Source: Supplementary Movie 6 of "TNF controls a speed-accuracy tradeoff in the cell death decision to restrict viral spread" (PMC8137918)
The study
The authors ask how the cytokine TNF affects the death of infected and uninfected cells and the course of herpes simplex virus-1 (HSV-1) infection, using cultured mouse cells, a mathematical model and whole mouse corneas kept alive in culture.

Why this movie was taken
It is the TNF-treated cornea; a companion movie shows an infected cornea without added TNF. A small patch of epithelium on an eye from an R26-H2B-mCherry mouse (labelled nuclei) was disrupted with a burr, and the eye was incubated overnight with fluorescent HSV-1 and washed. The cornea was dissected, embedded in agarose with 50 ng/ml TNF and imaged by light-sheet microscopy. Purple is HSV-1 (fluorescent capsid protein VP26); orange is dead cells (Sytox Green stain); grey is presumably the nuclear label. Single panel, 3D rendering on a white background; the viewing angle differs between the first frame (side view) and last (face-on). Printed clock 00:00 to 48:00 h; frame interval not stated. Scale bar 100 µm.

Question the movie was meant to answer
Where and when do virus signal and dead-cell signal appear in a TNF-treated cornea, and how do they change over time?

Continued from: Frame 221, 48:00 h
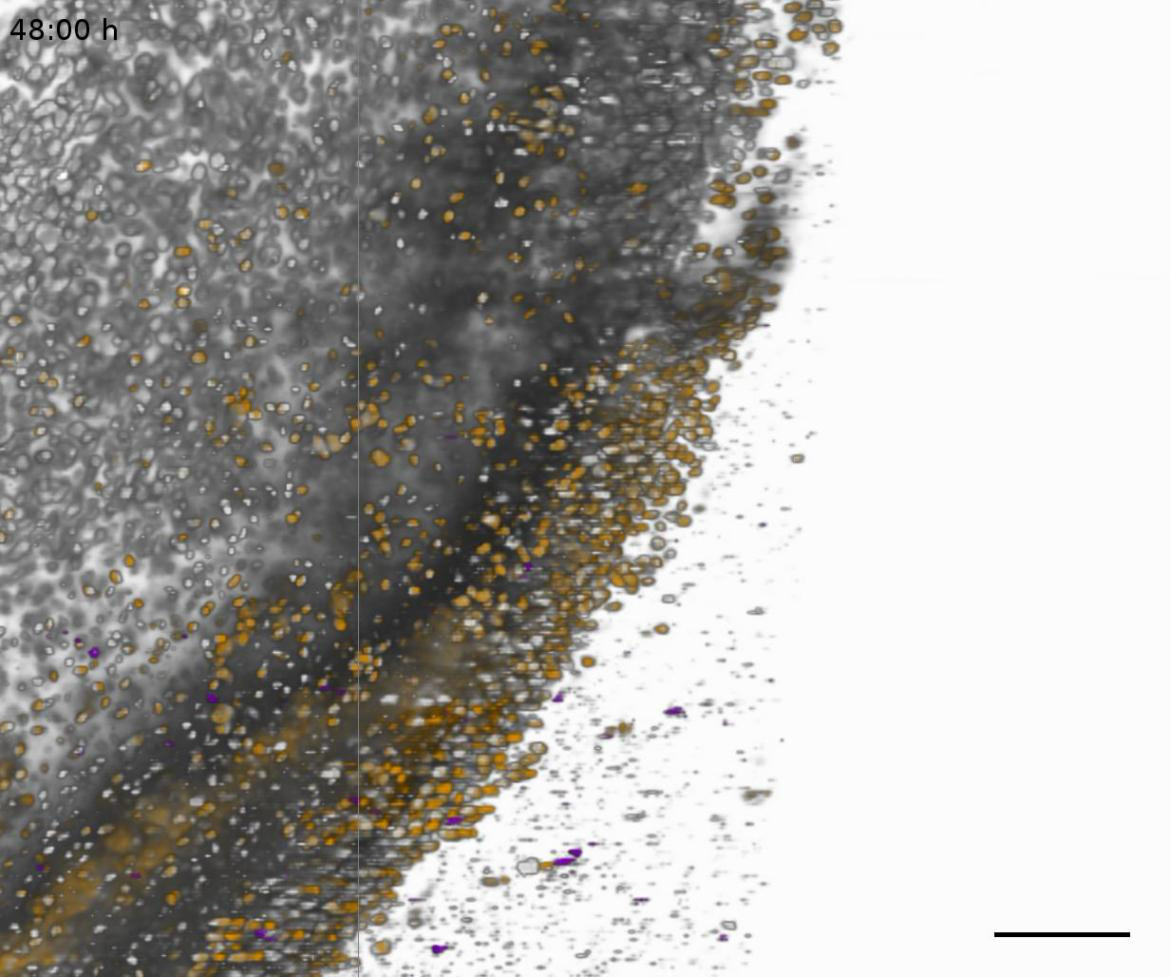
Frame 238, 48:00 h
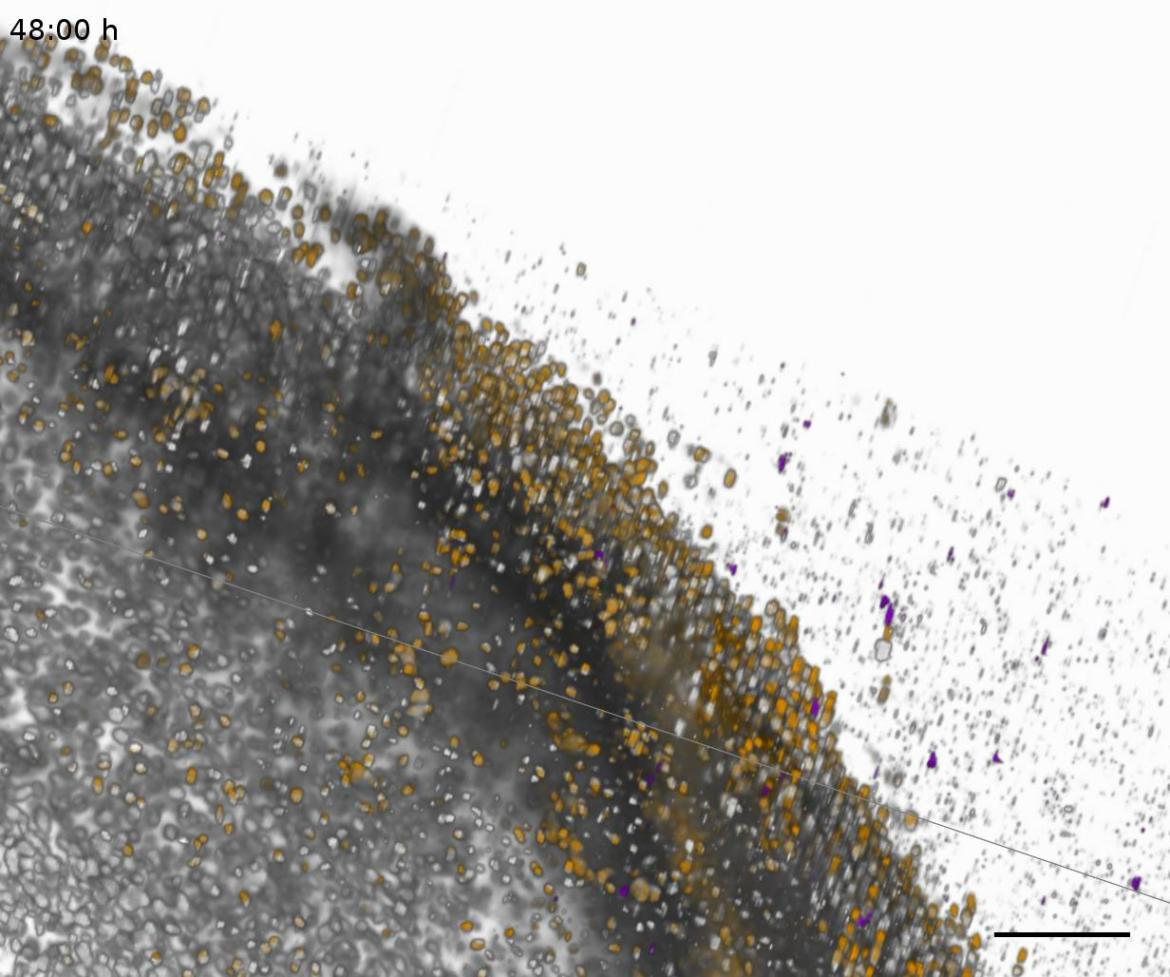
The cornea is still at 48:00, so the continuing turn shows no new death, movement or viral clearance. The marginal belt of Sytox-positive cells keeps a similar depth, up to about 100 µm, and the neighbouring sheet stays largely unstained with scattered single deaths. At one end, loosely spaced cells, many Sytox-positive, stay separated from the sheet by a small clear gap. Because the gap persists as the view turns, it is probably real detachment, fitting shedding or dissection damage, though TNF could have weakened these cells too.

VP26 still marks only isolated spots, with no cluster of infected neighbours. Outside the tissue, one elongated VP26 spot lies in line with a pale body and small Sytox-positive material, perhaps remnants of a shed infected cell. Most surrounding specks, however, fill the gel up to a straight volume edge, so I probably leaned too far in calling them all tissue debris; many may be particles or background.

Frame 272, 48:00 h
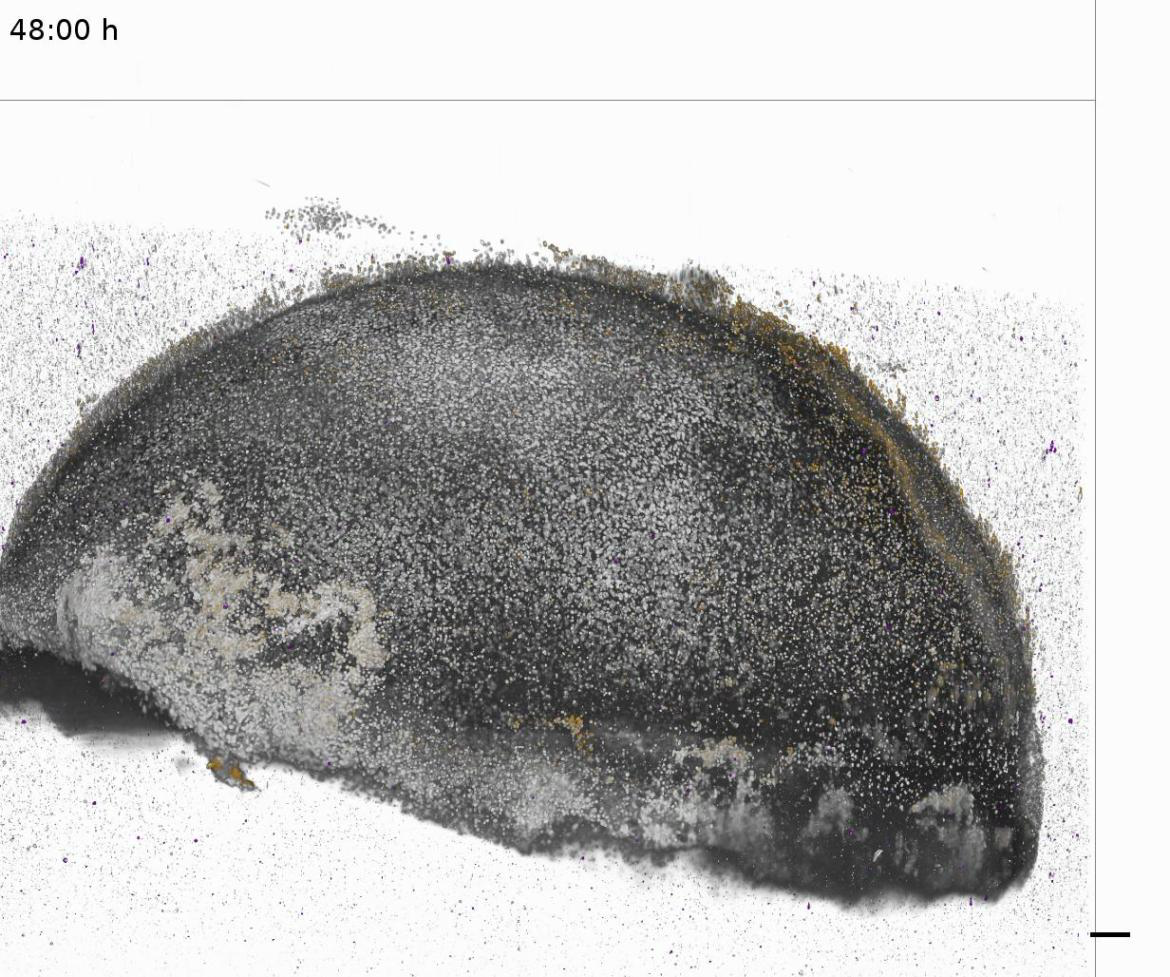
The cornea is still at 48:00, so pulling back shows no new death or viral clearance. It shows how local the response stayed: the dome, roughly 2.7 mm across, keeps its shape, with nuclei across most of the face in view and few obvious Sytox-positive cells. Death concentrates along about 1 mm of one outer flank, with a fainter fringe over the apex, though weak single signals are easily lost at this scale.

That flank is the convex surface, away from the ragged cut rim, so I probably gave dissection too much weight in explaining the belt; dying or shedding epithelium fits better. Loose cells float up to about 150 µm beyond the apex, which also suggests detachment. A compact dead group on the cut rim resembles the dissection-damaged cluster seen at the start.

Pale, partly Sytox-tinted patches elsewhere could be damaged or residual cell layers; their identity is unclear. VP26 remains only as scattered specks in tissue and gel. No infection focus is visible across the exposed cornea, but TNF's contribution still needs the untreated comparison.

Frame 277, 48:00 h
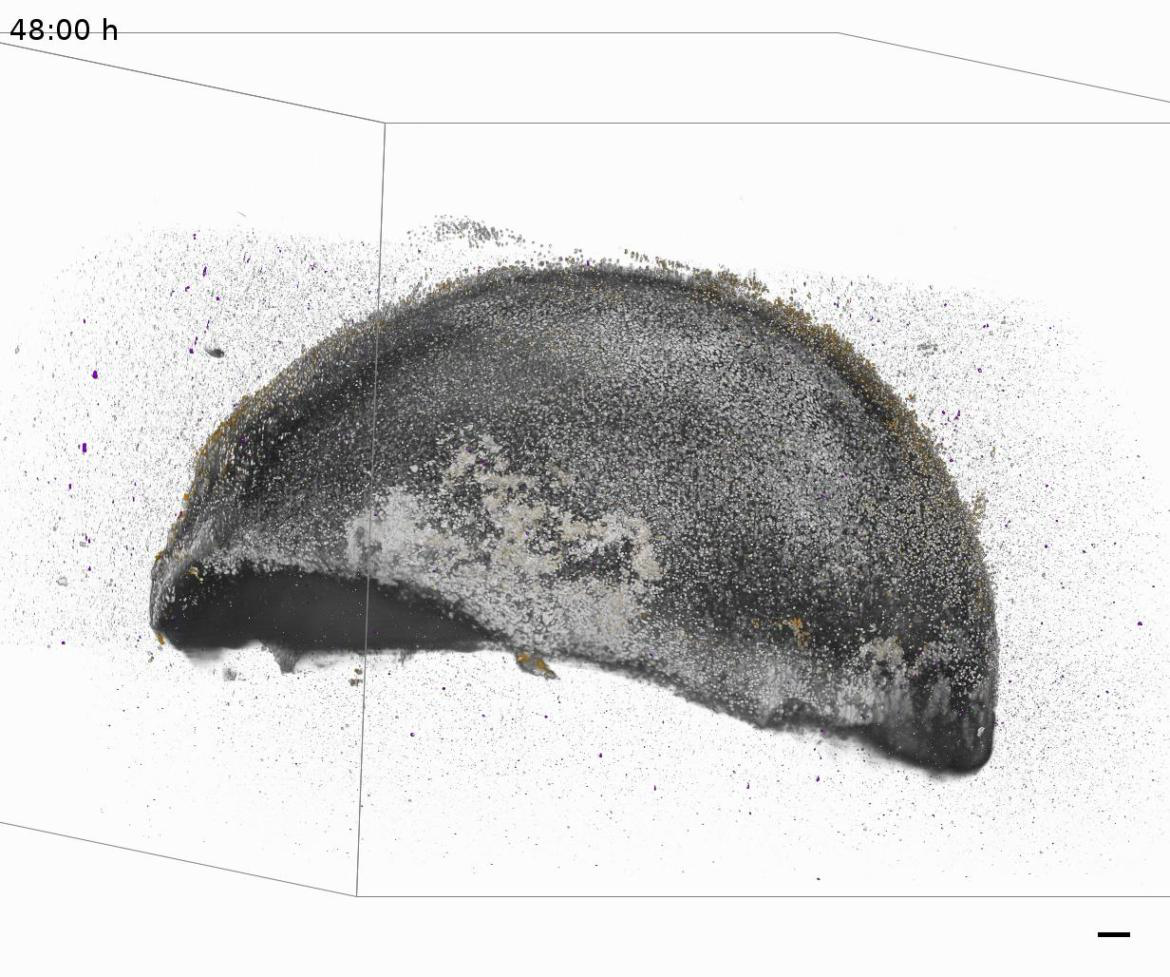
The cornea is still at 48:00, so no cells have died, moved or cleared virus; the turn instead shows how widely dead cells lie along its outer surface. Sytox-positive cells now trace a thin, patchy fringe along the newly exposed flank as it comes edge-on, as well as over the apex and down the opposite side. My last note probably overstated how local death was, because a thin dying or shedding layer is easily missed face-on. Normal surface loss, prolonged culture or TNF could each contribute.

The hollow beneath the cut rim looks almost free of Sytox, though dark tissue or weak signal could hide single deaths. Small Sytox-positive tags at the rim fit dissection damage. The pale patches move with the outer face near that rim, so they may be remnants of limbal or surface epithelium.

The larger VP26 spots on this side lie in the gel, well clear of tissue, and are probably clumps or debris. No infection focus accompanies the newly exposed dead fringe.

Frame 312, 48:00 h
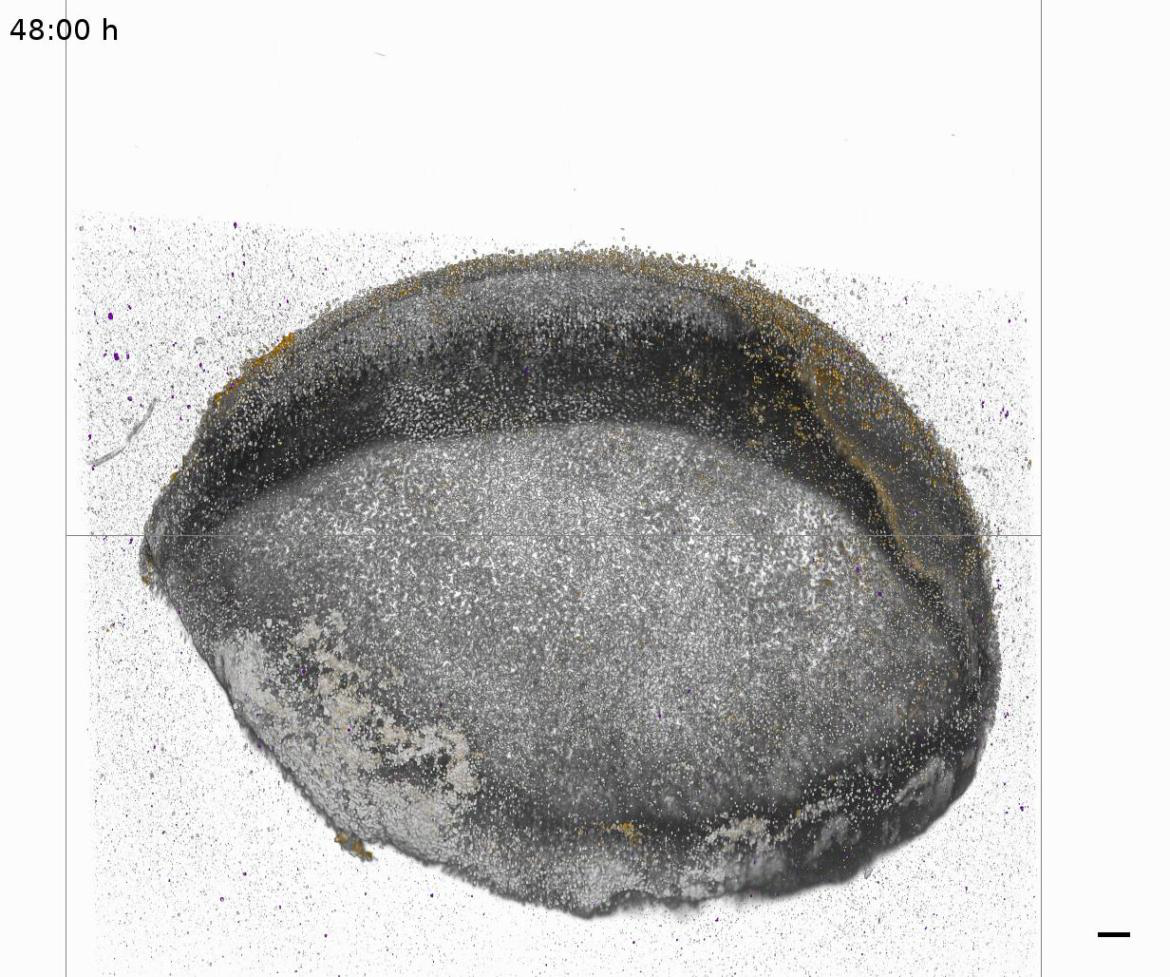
The cornea is still at 48:00, so turning it shows no new death, movement or viral clearance. It does expose where dead cells concentrate: a wrinkled, torn-looking outer patch near the cut rim, and a scalloped step running from near the apex down one flank. Sytox-positive cells line this step, which keeps its shape as the view turns and is probably the edge of a lifted or incomplete epithelial layer. Failed closure, peeling of dying cells or dissection tearing could each explain it, so I probably leaned too far toward a simple thin shedding fringe.

Face-on, the broad sheet beside the step has closely packed, mostly Sytox-negative nuclei, so much of the tissue kept intact membranes. One conspicuous VP26 spot overlies the wrinkled patch, perhaps a residual infected cell or a clump, but no VP26 cluster appears anywhere on the outer surface. Capsid production is therefore not visibly sustained, although this treated cornea alone cannot show that TNF caused the deaths or stopped the virus.

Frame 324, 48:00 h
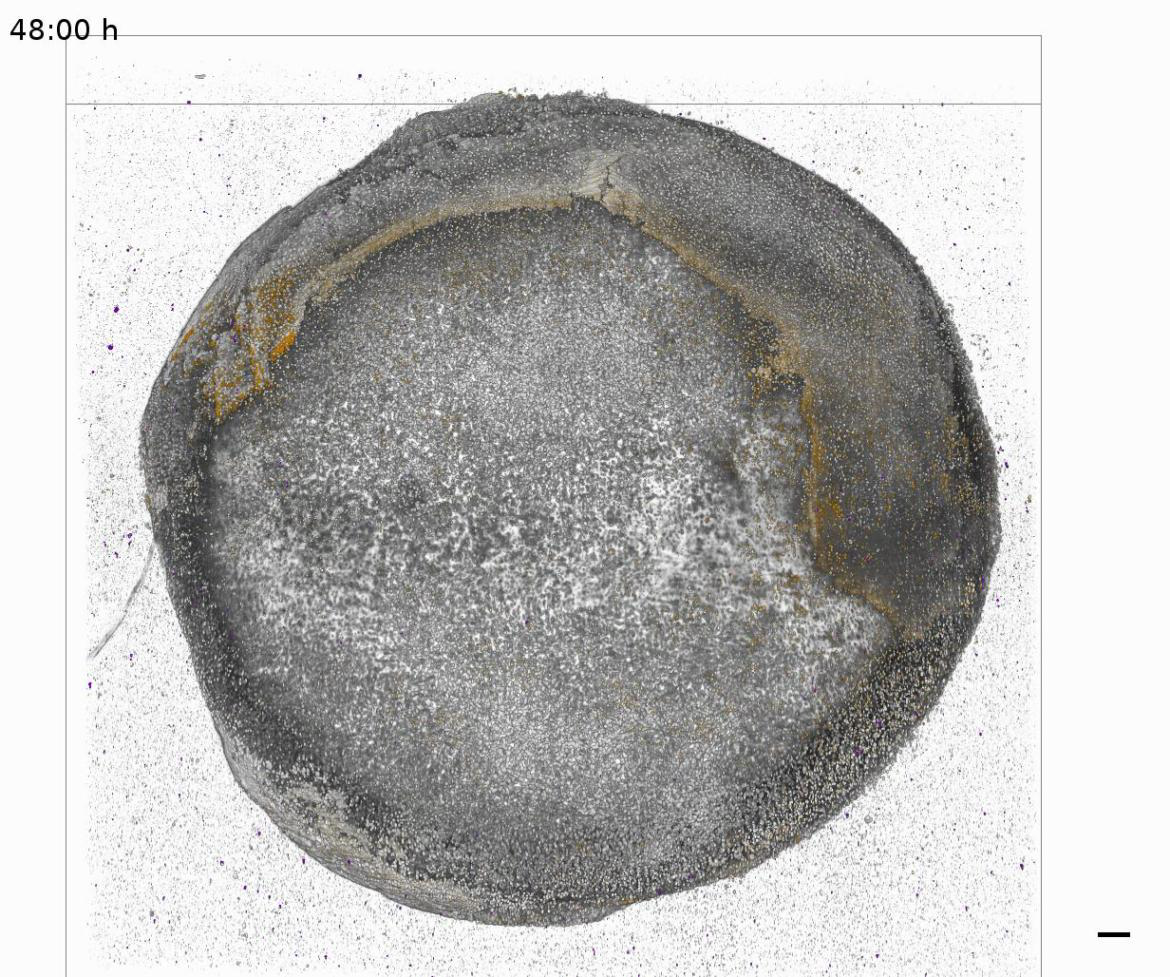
The cornea is still at 48:00, so no cells have died, moved or cleared virus in this interval. Face-on, though, the dying border is far longer than I described. The wrinkled dead patch and the flank step join into one scalloped edge that arcs more than 3 mm around much of the dome, meeting in a cracked pucker. Failed closure of a small burr wound is therefore an unlikely sole cause. A sheet that peeled, retracted or tore, with cells dying along its edge, fits better.

Within this edge, nuclei are mostly Sytox-negative, finely packed in places and coarser across the middle. Different cell layers may be exposed, although uneven resolution could contribute.

VP26 remains in isolated spots, mostly in the gel, with a few over the flank and no cluster even across this broad view. Death thus outlasts visible capsid production, but TNF's part in either still depends on the untreated cornea.

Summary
The corneal epithelium normally keeps HSV-1 out; wounding lets virus reach cells that, once infected, make VP26 as they assemble capsids. At 00:00 the epithelium holds scattered dead cells, a Sytox-positive crescent beside the probable wound, and only isolated VP26 spots. By about 02:30 migrating epithelium covers the nuclear-poor patch. Sytox rises here before a first VP26 patch appears around 05:00. From 10:00 a mixed VP26/Sytox cluster grows and travels along the cornea, in step with the sliding sheet, while stromal nuclei and the crescent stay put. Its VP26 area plateaus near 2,000 µm² at about 19:00–23:00, surrounded by many dead cells without VP26. VP26 then declines from about 24:00, the cluster stalls around 30:00, and two faint spots remain in it at 48:00, as expected if infected cells die faster than new ones make capsids. Death continues nearby while the epithelium upstream resumes migrating. Final views show Sytox-positive cells along a long scalloped edge, probably a torn, peeling or retracted sheet, while much of the tissue excludes the dye.

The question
Largely answered for one region. VP26 accumulates locally from about 05:00 near the probable wound, within a zone where cells are already dying. It peaks at about 19:00–23:00, declines from about 24:00, and leaves isolated spots at 48:00. Sytox is present from 00:00, increases earlier, extends beyond VP26 and outlasts it. Renderings differ between close-ups and the time course, so signal amounts cannot be compared between them, and tissue ahead of the cluster was hidden before 23:00. In the companion cornea without TNF, a VP26 focus also starts among dead cells within the first hours but grows nearly in place to about 13,700 µm² by 32:30, six times this cornea's peak, and persists as a protruding VP26- and Sytox-positive plug at 48:00. The contrast fits TNF limiting viral spread, but with one cornea of each kind, different wounds and different starting damage, it does not show that TNF-driven death is the cause.

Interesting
1. The infected, dying cluster travels at up to about 45 µm/h, and unstained epithelial nuclei slide the same way at about 30–40 µm/h while stroma and crescent stay fixed. Wound closure may carry infected cells and deposit virus elsewhere. Fairly sure of transport by the sheet; unsure whether it helps or hinders infection. The untreated focus moved only about 75 µm in 27 h. Track labelled epithelial cells while blocking migration.

2. Most Sytox-positive cells lack VP26, and death begins before clear VP26. They could be TNF-killed bystanders, wound casualties, or infected cells that died before making late protein; the fixed crescent may be keratocytes, which die beneath epithelial abrasions in mice (PMC4361664). Confident of the pattern, not the cause. Stain for an immediate-early viral protein such as ICP4 and a keratocyte marker, and compare uninfected wounded corneas with and without TNF, adding caspase-8 or RIPK1 inhibitors.

3. At 48:00 dead cells line a scalloped edge arcing more than 3 mm, far beyond the small focus. The epithelial sheet may have lost adhesion or torn. The untreated cornea also ends with a smaller Sytox-lined edge away from its focus, so culture or handling can produce one without TNF. Fairly sure of the edge; its origin and timing are unknown. Image whole corneas throughout, with basement-membrane and junction markers, in TNF-treated, untreated and uninfected tissue.

